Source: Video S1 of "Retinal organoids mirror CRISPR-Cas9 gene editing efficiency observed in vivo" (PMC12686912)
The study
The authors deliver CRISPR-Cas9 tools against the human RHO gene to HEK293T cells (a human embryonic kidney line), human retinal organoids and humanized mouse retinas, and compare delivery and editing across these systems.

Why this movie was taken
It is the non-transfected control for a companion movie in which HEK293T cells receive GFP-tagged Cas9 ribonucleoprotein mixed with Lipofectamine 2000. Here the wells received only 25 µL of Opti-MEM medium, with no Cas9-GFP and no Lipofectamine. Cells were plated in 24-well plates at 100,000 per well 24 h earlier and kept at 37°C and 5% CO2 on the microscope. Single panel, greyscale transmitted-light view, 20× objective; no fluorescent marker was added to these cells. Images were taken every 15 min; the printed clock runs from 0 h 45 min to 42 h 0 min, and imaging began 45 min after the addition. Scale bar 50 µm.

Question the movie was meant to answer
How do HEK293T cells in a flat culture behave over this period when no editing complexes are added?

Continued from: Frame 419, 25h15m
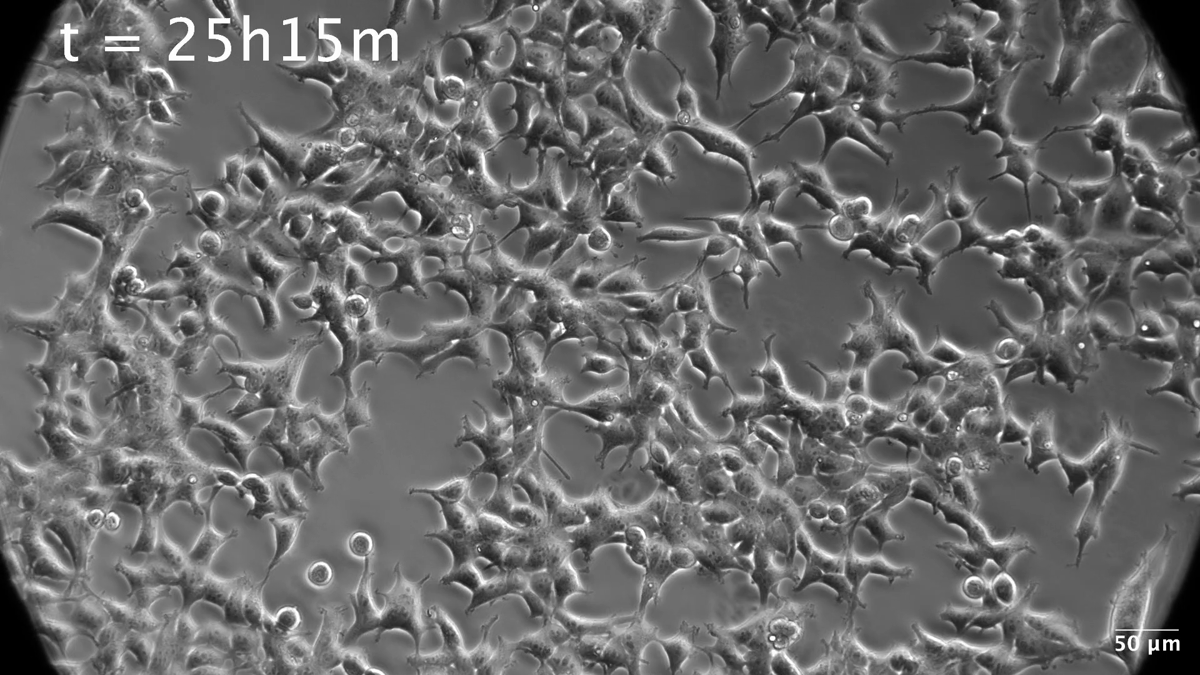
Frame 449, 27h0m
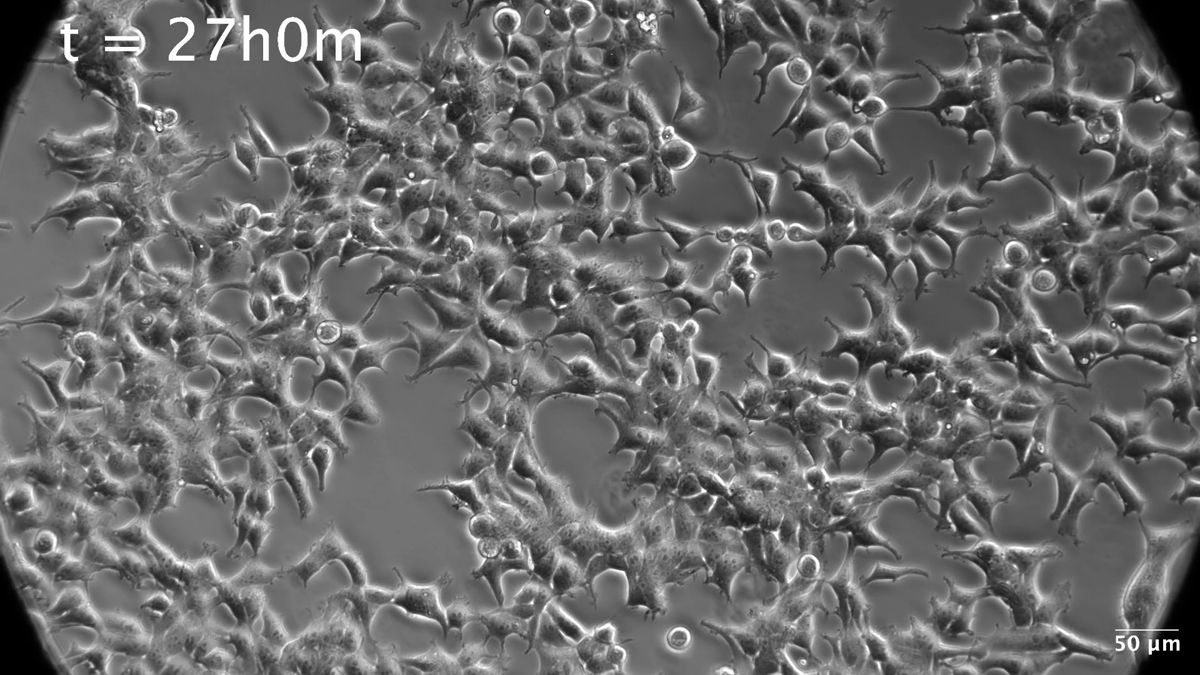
The HEK293T cells are dividing at exposed sites, and their daughters now bridge bare substrate. The two isolated round cells in the lower-left clearing each became a touching pair by about 26h0m. Spread cells replaced them by 26h45m in a chain reaching from the lower-left group toward the central network, so division followed by re-adhesion probably built it. On the thin link right of the upper chain, two cells rounded by 26h0m and a third by 26h45m; all three sites held pairs by 27h0m.

The network is also pulling tighter in places. The central gap widened downward and its rim smoothed, probably as actomyosin tension drew the lower margin back. The arched bridge from the upper chain thinned to a thread, with a large rounded cell at one end.

The lobed lower cell became unrecognisable after about 25h45m, leaving death or blebbing division unresolved. Two new granular clusters at the upper margins are similarly ambiguous; widespread loss is not evident.

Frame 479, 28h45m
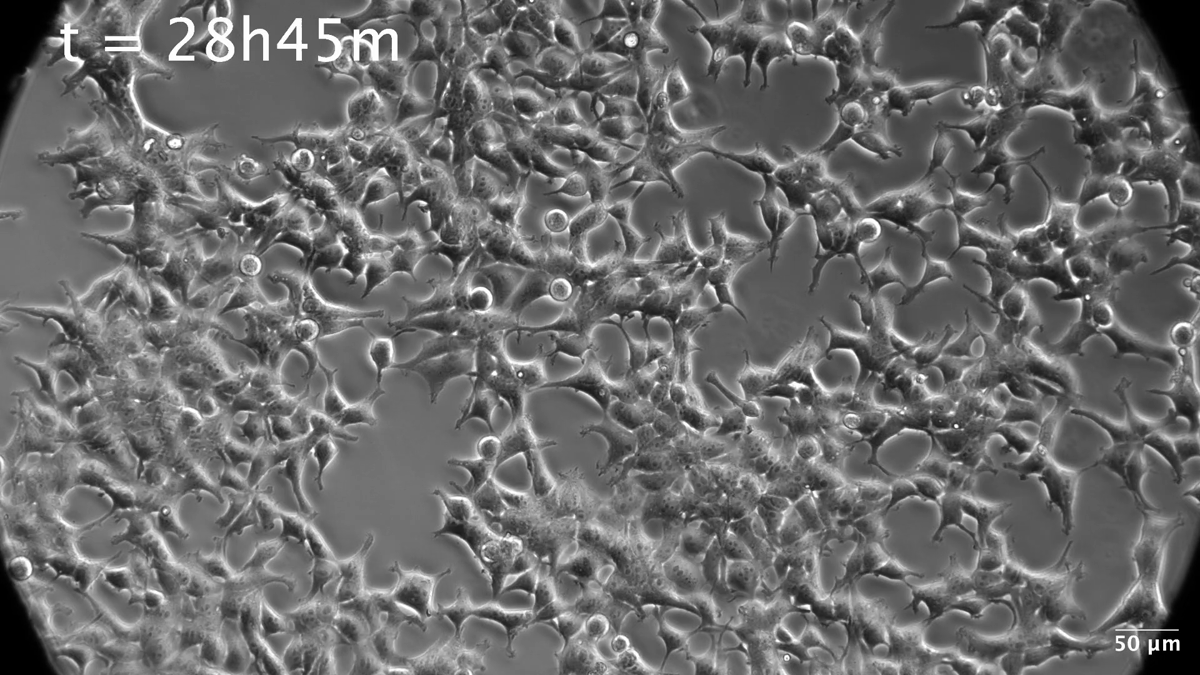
The HEK293T cells are turning divisions into stronger links, reinforcing the network and closing some of its gaps. A cell on the thinned bridge from the upper chain was round at 27h30m, a touching pair at 27h45m and largely respread by 28h15m. The large round cell at the bridge's end also flattened, and the thread is now a broad cell bridge, probably because re-adhering daughters supply both cell–cell contacts and fresh substrate anchors. Farther right, one round cell became a pair by 27h45m, while another turned blebbed at 28h15m and gave way to spread cells by 28h45m, again fitting blebbing division.

The central gap has narrowed as neighbouring cells advanced, so its earlier tension-driven widening was only temporary. Cells have also largely covered the inlet below the left group.

The two granular clusters at the upper margins did not respread: one persists as bright fragments and a compact bright sphere lies near the other's site, making death more likely there. Rounded cells elsewhere remain numerous, but fragmented ones are still rare.

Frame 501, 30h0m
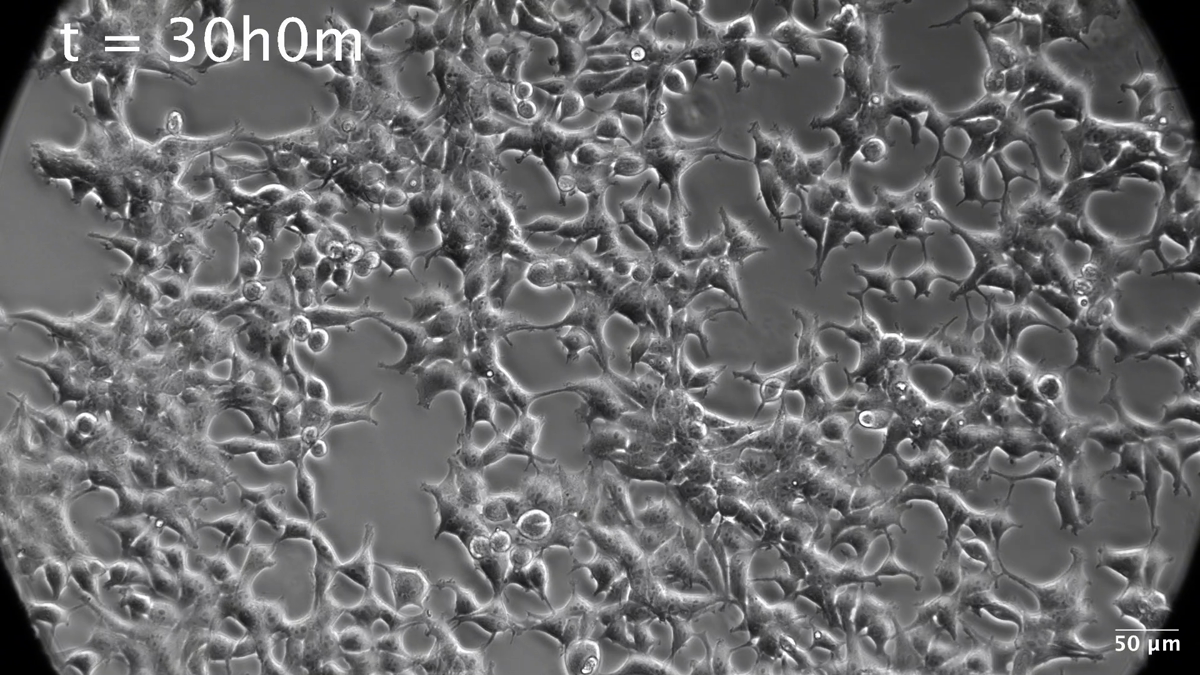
The HEK293T cells have kept dividing, in local bursts as the network thickens, with several neighbours loosening from the substrate at once. Four or so cells round up together above the central gap from about 29h30m, and by 30h0m touching pairs line the gap's left margin. The burst may reflect sister cells whose cycles are still roughly in step, though chance could also explain it. In the lower-central group, an unusually large cell, a little over 20 µm across against about 18 µm for other rounded cells here, has rounded within the last few frames. It is probably entering mitosis with extra DNA, plausible in this aneuploid line.

On the right, the large round cell flattened by 29h0m. Another nearby rounded by 29h15m, became lobed at 29h45m and was spreading by 30h0m, fitting blebbing division. A third, round from 29h15m to 29h45m, is now a granular cluster, leaving division or death open.

The upper-left fragments and the compact sphere near the top persist without spreading, strengthening the dead-cell reading. Bare gaps remain, and losses still look few.

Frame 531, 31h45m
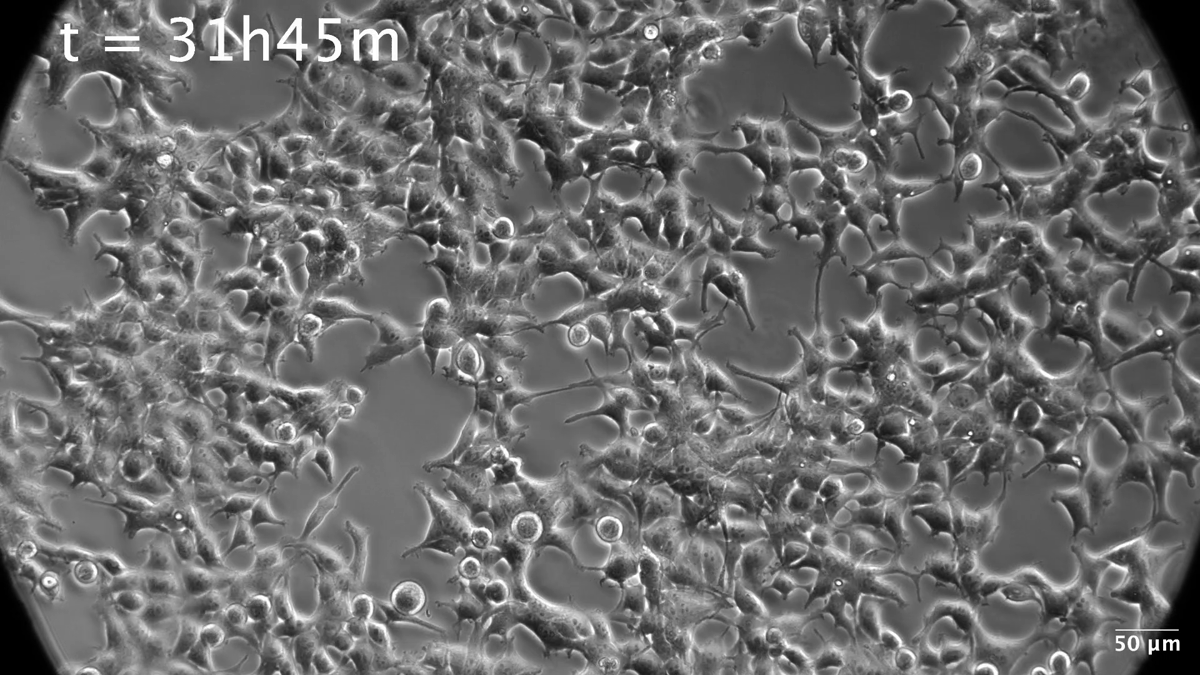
The HEK293T cells are completing the burst of divisions above the central gap: the round cluster was lobed and flattening by 30h15m to 30h30m and had merged into a spread sheet by 31h45m, supporting several nearly synchronous mitoses. At the gap's left margin, a cell with a long process pulled it in, rounded by 31h0m and became a touching pair by 31h45m, a clear case of a protrusive cell giving up its adhesions to divide.

On the opposite margin, fan-like protrusions narrowed to a spike by 31h15m and rounding cells now occupy the column, so mitotic entry there probably withdrew cover from the substrate. The narrow bridge across the gap nevertheless held, while the chain below the left group has thinned and may have parted.

The unusually large cell has stayed round for about two hours, longer than most divisions here; slow chromosome alignment in a polyploid cell is plausible, as is arrest. Other large round cells have appeared nearby. The older bright remnants persist, without widespread loss.

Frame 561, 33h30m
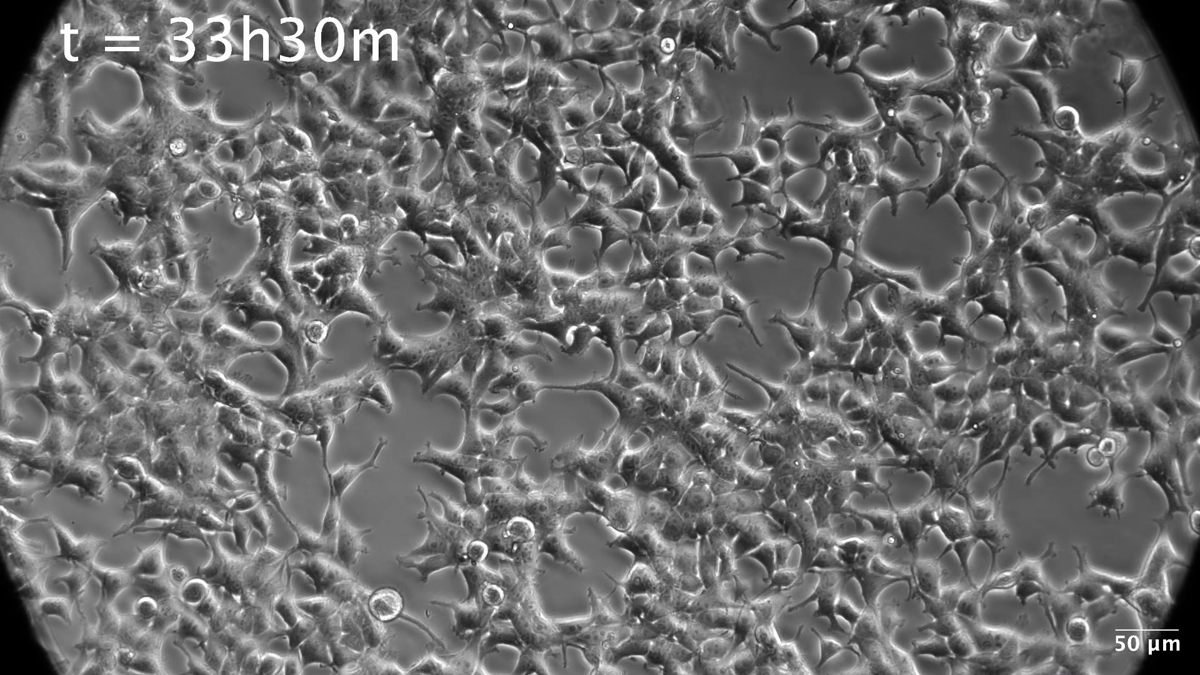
The HEK293T cells are still dividing inside a network that keeps giving way where its links are thin. Below the central bridge, one round cell became a touching pair at 32h0m, blebbed at 32h15m to 32h30m, and had flattened by 32h45m, a well-resolved blebbing division. The pair at the central gap's left margin also respread by about 32h15m to 32h30m, confirming that cell's mitosis.

The unusually large cell stayed round past three hours, and at 33h30m it looks smaller and less even; late division or collapse are both possible, with arrest or a faulty mitosis now more plausible. Its large neighbour pinched into unequal lobes at 32h30m, but from 32h45m it showed mainly one rounded outline again and had nearly flattened by 33h30m. The furrow may have regressed, leaving one cell with extra DNA, or one daughter may simply overlap the other.

At lower right, the gap's margin separated and left a spiky cell stranded on bare substrate, probably after cell–cell contacts failed under traction. Spindle-shaped cells again connect the left group to the cells below it, so any parting there was temporary. Losses remain few.

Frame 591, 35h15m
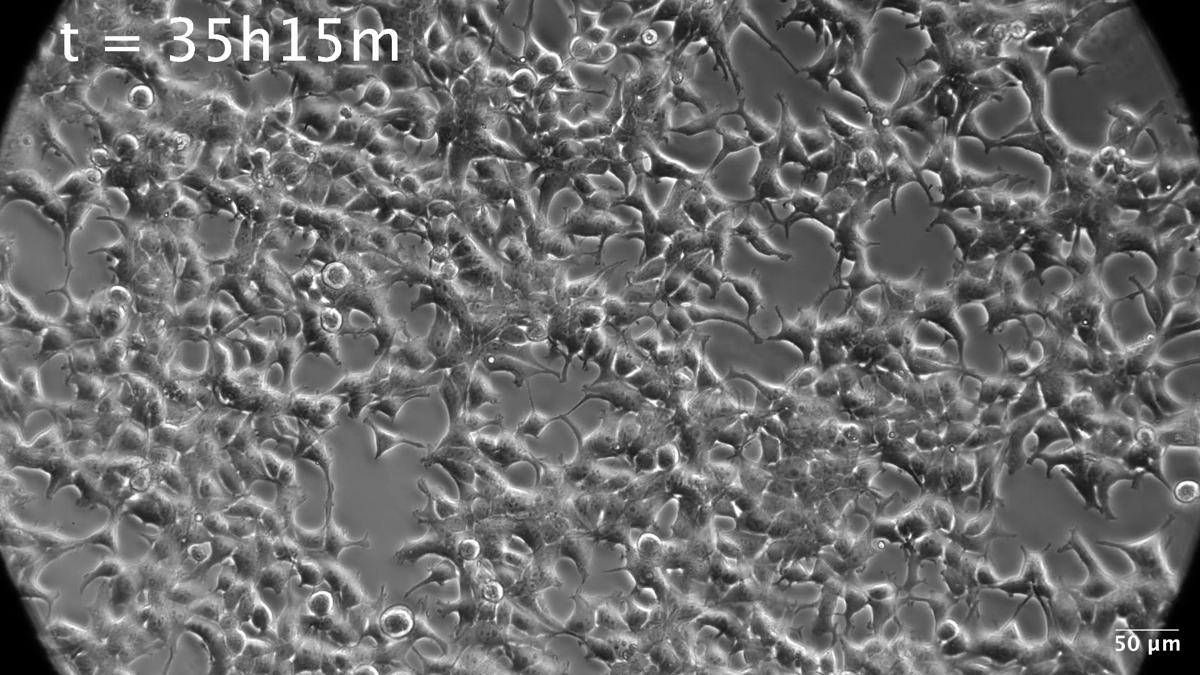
The HEK293T cells are covering bare substrate faster than the network opens it, as neighbours advance and daughters respread. In the left group, the large bare space narrowed steadily from 33h45m and was mostly covered by 35h15m. The lower-left clearing lost roughly a third of its area, and smaller gaps near the centre and in the lower-central group also shrank, so protrusion and proliferation are probably winning locally over rim tension. At lower right, the stranded spiky cell now seems reconnected with the gap's margin.

The unusually large cell of the lower-central group became a lobed cluster at 33h45m and flattened cells held its place by about 34h30m, so a late, blebbing division after some three and a half hours fits best. Above the left gap, one cell was round until 34h0m, blebbed at 34h15m and flattening by 34h30m to 34h45m, fitting another blebbing division. At upper right, a lone cell withdrew its processes and rounded by 34h15m; a lobed cluster nearby at 35h15m may be its division or death.

Not every rounded cell recovers. The left group's tip cell, round since about 15h30m, is still a granular sphere after nearly 20 h, which points to a dead or arrested cell. A very large one beside the lower-left clearing has been round since 31h30m. Losses remain few.

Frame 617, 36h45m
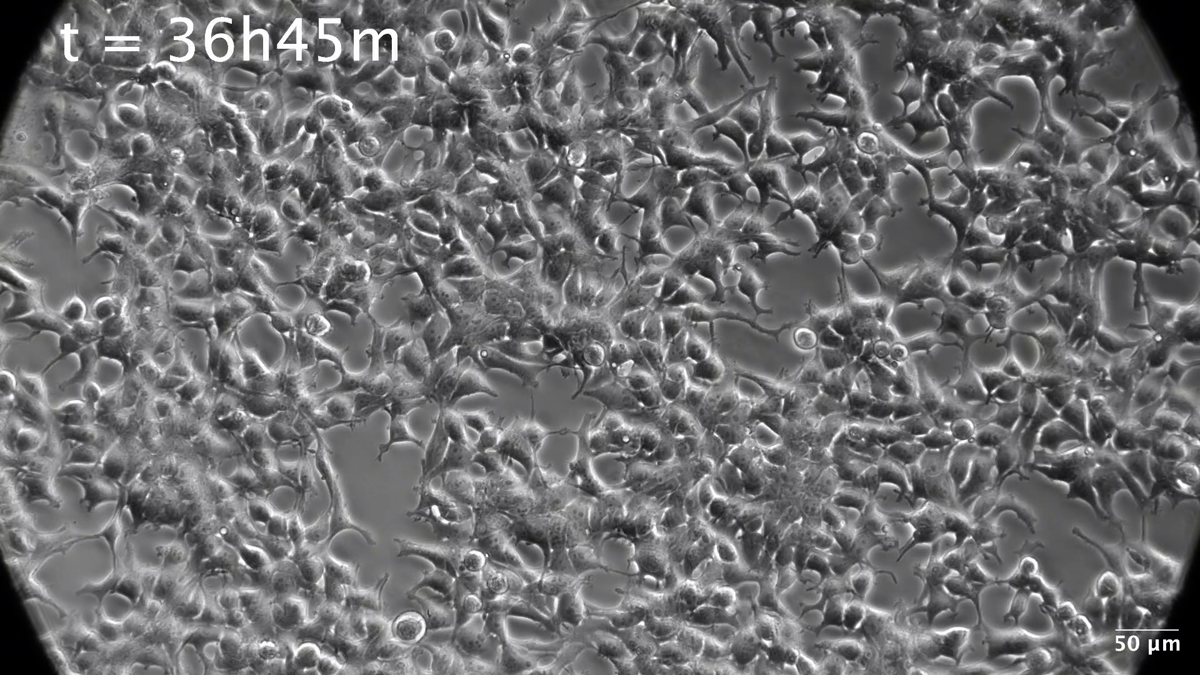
The HEK293T cells are dividing in another local burst, this time around the upper-right gap and the island below it. Three cells there were rounded by 36h0m. One was lobed by 36h30m and flattening by 36h45m, while the other two had become touching pairs by then, one after blebbing. These events show how fast cells can pass from rounding to daughters in this well, generally within an hour. Last note's lobed cluster at upper right had given way to spread cells by 35h30m, so it was probably a blebbing division rather than a death.

The upper-right and lower-right gaps have narrowed as neighbours advance over their margins, but the large lower-left clearing has barely changed, so filling is uneven.

The very large cell beside that clearing remains round after more than five hours, strengthening the case for mitotic arrest or dying. In the left group, two round cells are granular and lobed: one is the tip cell, which has been round for about 21 h and cannot be in a normal division, while for the other division or death stays open. Loss is still not widespread.

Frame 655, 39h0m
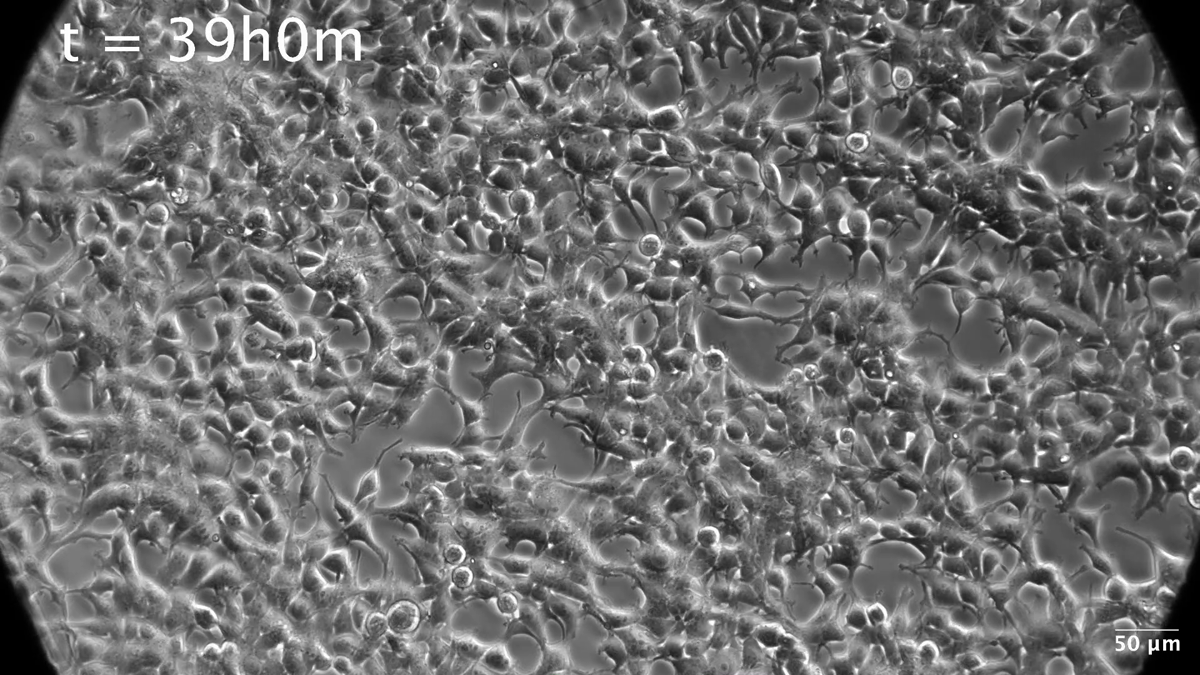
The HEK293T cells have begun to colonise the lower-left clearing, where filling had stalled. Its upper margin sends processes inward by 37h15m to 37h30m, and by 37h45m a spindle-shaped cell stretches across the substrate; by 39h0m it and its neighbours subdivide the space. The large gap at the left edge also mostly closes by about 38h15m. Yet bare pockets near the central gap enlarge, and dense cords of cells form across the upper right with openings beside them, probably because actomyosin tension bundles cells and redistributes the open substrate.

Division continues: in the left group, a bright rounded cell became lobed by 38h0m and had flattened by 38h30m, fitting another blebbing division.

Nearby, the left group's tip cell finally changed. After nearly 23 h as a granular sphere it slumped into an irregular mass at 38h30m and was no longer recognisable by 39h0m, most likely a long-dead or arrested cell breaking up. A bright vesicular cluster at upper left has lasted about two hours, probably a corpse. The very large cell below the clearing also remains round, making arrest or dying likelier. Losses remain few.

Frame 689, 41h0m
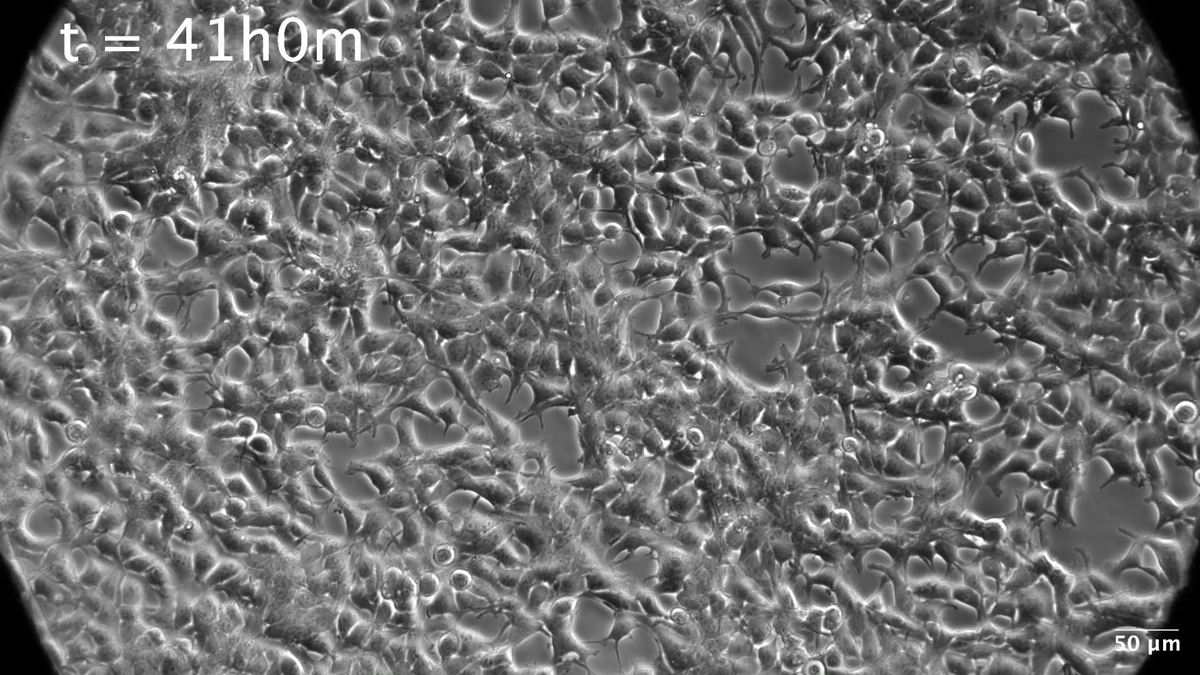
The HEK293T cells are filling the lower-left clearing from its margins while still dividing along the remaining gaps. Elongated cells now cross that clearing and leave only small pockets, probably because protrusion and daughter-cell spreading outpace rim tension there. At lower right, by contrast, cells withdrew and the bare patch grew slightly, so traction still redistributes space even in a crowded network.

On the upper margin of the central gap, cells rounded from about 39h15m; a touching pair at 40h0m had flattened by 40h15m, a fast re-adhesion. Beside the right-hand gap, a cell with a long process pulled it in, rounded by 39h30m, and was replaced by a lobed row at 40h0m that then spread, probably its division. A cell at the central gap's lower-left margin became lobed at 40h15m and flattened by 41h0m, fitting blebbing division.

The very large cell was still a smooth sphere at 40h30m, nine hours after it rounded, and became a cluster of several bright lobes at 40h45m. A delayed, possibly multipolar division, or blebbing as it slipped out of mitosis, would explain this; death by fragmentation is also possible. One round cell above the central gap persisted for two hours and is now granular and blebbed, suggesting death. Losses remain few.

